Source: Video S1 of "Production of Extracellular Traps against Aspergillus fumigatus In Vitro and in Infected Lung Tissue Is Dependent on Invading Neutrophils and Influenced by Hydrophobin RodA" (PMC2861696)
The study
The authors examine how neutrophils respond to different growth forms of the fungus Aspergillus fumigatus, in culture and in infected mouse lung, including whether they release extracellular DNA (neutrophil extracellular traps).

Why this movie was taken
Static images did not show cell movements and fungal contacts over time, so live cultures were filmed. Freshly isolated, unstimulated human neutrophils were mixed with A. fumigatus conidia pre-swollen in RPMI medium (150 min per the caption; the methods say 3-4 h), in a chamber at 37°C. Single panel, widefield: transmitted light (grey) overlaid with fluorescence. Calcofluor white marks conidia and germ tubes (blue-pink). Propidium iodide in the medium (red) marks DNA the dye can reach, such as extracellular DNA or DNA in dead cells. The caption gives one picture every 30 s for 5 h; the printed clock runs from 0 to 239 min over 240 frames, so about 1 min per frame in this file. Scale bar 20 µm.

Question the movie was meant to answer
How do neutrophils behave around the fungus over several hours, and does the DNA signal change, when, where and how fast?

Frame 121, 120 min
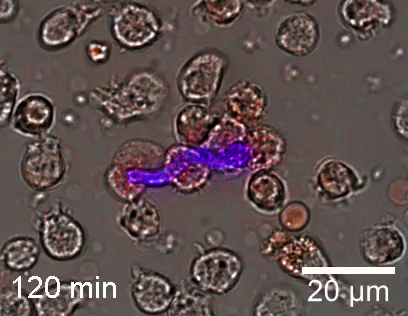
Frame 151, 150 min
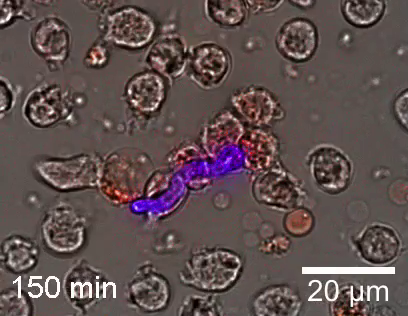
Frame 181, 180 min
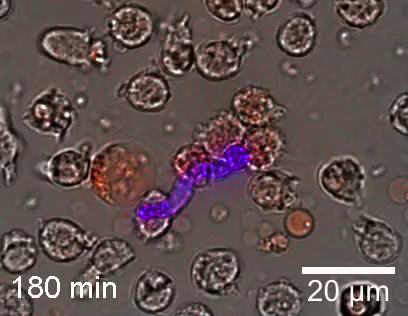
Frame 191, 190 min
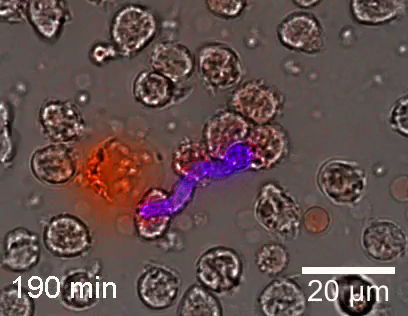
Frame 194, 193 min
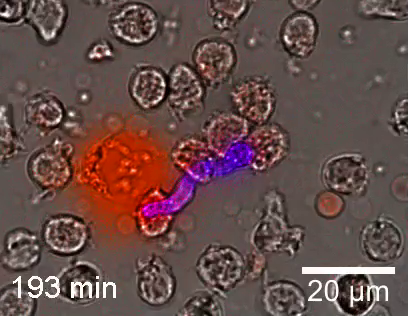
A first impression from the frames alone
One neutrophil balloons for about an hour behind a nearly closed membrane, then opens within about 2 min. Seen: the cell loses its ruffles, and a granule-poor bleb appears at 117 min and does not retract. It becomes a smooth balloon by about 136 min, reaches about 14 µm, and turns from bounded tint to open cloud between 189 and 190 min. Established: stimulated NET release elsewhere can pass through about an hour of intracellular chromatin swelling. Inference: the persistent clear bleb and a width well beyond neighbouring cells suggest cortex detachment and water influx. This could be an osmotic or pore-driven lytic route, or a mixture of lysis and NET release.

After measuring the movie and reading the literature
One neutrophil swells for an hour, then bursts
One white blood cell at the tip of a growing mould rounded up, swelled for about an hour with its contents held in, then broke open and spilled DNA within two to three minutes, an event the source paper itself had already pointed out as the release of a DNA trap.

Limits first. This is 1 cell and 1 opening; 0 of 2 other in-vitro movies repeat the sequence. The tests that would separate mechanisms (depth, chromatin, membrane and cortex markers, a second dye, inhibitors) were not filmed.

The observation is real. A neutrophil wrapped around the germ tube tip blebs strongly from about 97 min, earlier than the first reader noted. A large granule-poor bleb stands out at 117 min, ruffles vanish, and another neutrophil lies between cell and fungus at 125-133 min. From about 136 min the cell is smooth and round. Hand outlines grow from 10-11 µm to about 15 µm by 188 min; 8 of 8 neighbours are 7-10.5 µm. If spherical, that is roughly a 2-4-fold volume gain once outline error is included.

Red signal inside exceeds that of 8 free neighbours throughout, but until about 171 min it is no higher than in 2 attached cells that never burst, so the early tint is not evidence of a leaky membrane. It rises in the last 10-15 min. It ends at the rim until 188 min; at 189 min the first signal outside appears only at the lower left, and a minute later on all sides. The displayed rise takes 2-3 min. No splice or illumination step was found; a ceiling in the dye layer remains possible.

The best reading is ordinary lytic NET release. A study of stimulated human neutrophils found the same order, an hour-long swelling phase and a large fall in membrane tension before rupture. In the source paper the NADPH oxidase inhibitor brought extracellular DNA to about control level, which supports NETosis in the population, not in this cell. The osmotic or pore-driven route is not excluded: the cell outgrew its neighbours, whereas the reference study saw no height gain above round resting cells. The nearest imaged pore-type death becomes porous early and leaks slowly, unlike this late opening.

The source paper already reports the core. The caption points to explosive release at 189-191 min, the text says enlargement precedes a final burst, the discussion allows hours of preparation, and Fig. 3A prints this cell. Fig. 3B shows similar cells, read as preparation for release in the caption and as death without NETs in the text. What is left is detail from one cell: early blebs, slow enlargement, late tint rise and a one-sided first leak. Interest is low.

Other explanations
1. Osmotic or pore-driven lysis (leukotoxic hypercitrullination, gasdermin/NINJ1 rupture) with spill of swollen chromatin: about 22%. For: clear blebs, estimated 2-4-fold volume gain, tint rising over the last 10-15 min before opening. Against: ionomycin death makes the membrane porous within 15 min and then leaks slowly (PMC5423591), whereas opening here is late and abrupt. Untested, and it overlaps with the favoured reading.

2. Flattening rather than volume gain: about 5%. For: no z data; a neighbour dents the outline at frames 162-170. Against: the outline returns to a smooth circle, whereas spread cells here are irregular and ruffled.

3. Mechanical rupture by neighbours: under 10% as sole cause, possible as trigger. For: neighbours press or pull the left face at intervals in frames 150-187, and the leak starts on the lower left. Against: nearly 40 min of such contacts did not burst it; 1 event.

4. Artefact of display, focus or splice: about 3%. Frame-difference and field-background checks are clean; dye-layer clipping is not excluded.

The readings overlap, so these figures need not sum to 100%.

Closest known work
Nearest: PMC2861696 (source; passages and Figs 1, 3, 7, S1 opened): same cell, same event, enlargement and burst stated. Left as new: only measurements of this 1 cell (size curve, late tint rise, early blebs, one-sided first leak) and that the enlargement takes tens of minutes rather than being "rapid".

PMC6138659 (passages opened): PMA, LPS or ionophore-stimulated human neutrophils; about 1 h of chromatin swelling inside a rounded cell, cortex loss, then rupture at a predictable side. Differs: no fungus, and height not above that of round unstimulated cells.

PMC5423591 (passages opened): PMA gives nuclear swelling first, ionomycin gives early porosity and slow DNA leak.

PMC5095114 (passages opened): membrane-damage mimics of NETosis.

PMC10626426 (passages opened): candidalysin induces calcium-linked NET-like structures, probably through pores; a different fungus.

PMC7132277 (Thiam, cytoskeleton disassembly in NETosis): not in the open collection, not read.

PMC8720079 and PMC12547243: search hits only, not opened.

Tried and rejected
Automatic circle (Hough) fitting failed on the low-contrast rim and was replaced by hand outlines. The raw red channel mostly shows transmitted light, so red minus green was used. The fixed-patch tint before frame 130 is contaminated by the germ tube overlay and was not used as DNA signal. My earlier claim that faint early tint shows a leaky membrane was withdrawn: two unburst attached cells have the same value. The literal "few seconds" release could not be tested at 1 frame per min. A neighbour-contact trigger was considered and not adopted (n = 1). Searches for volume or aquaporin change in NETosis and for ballooning neutrophils found no direct match.

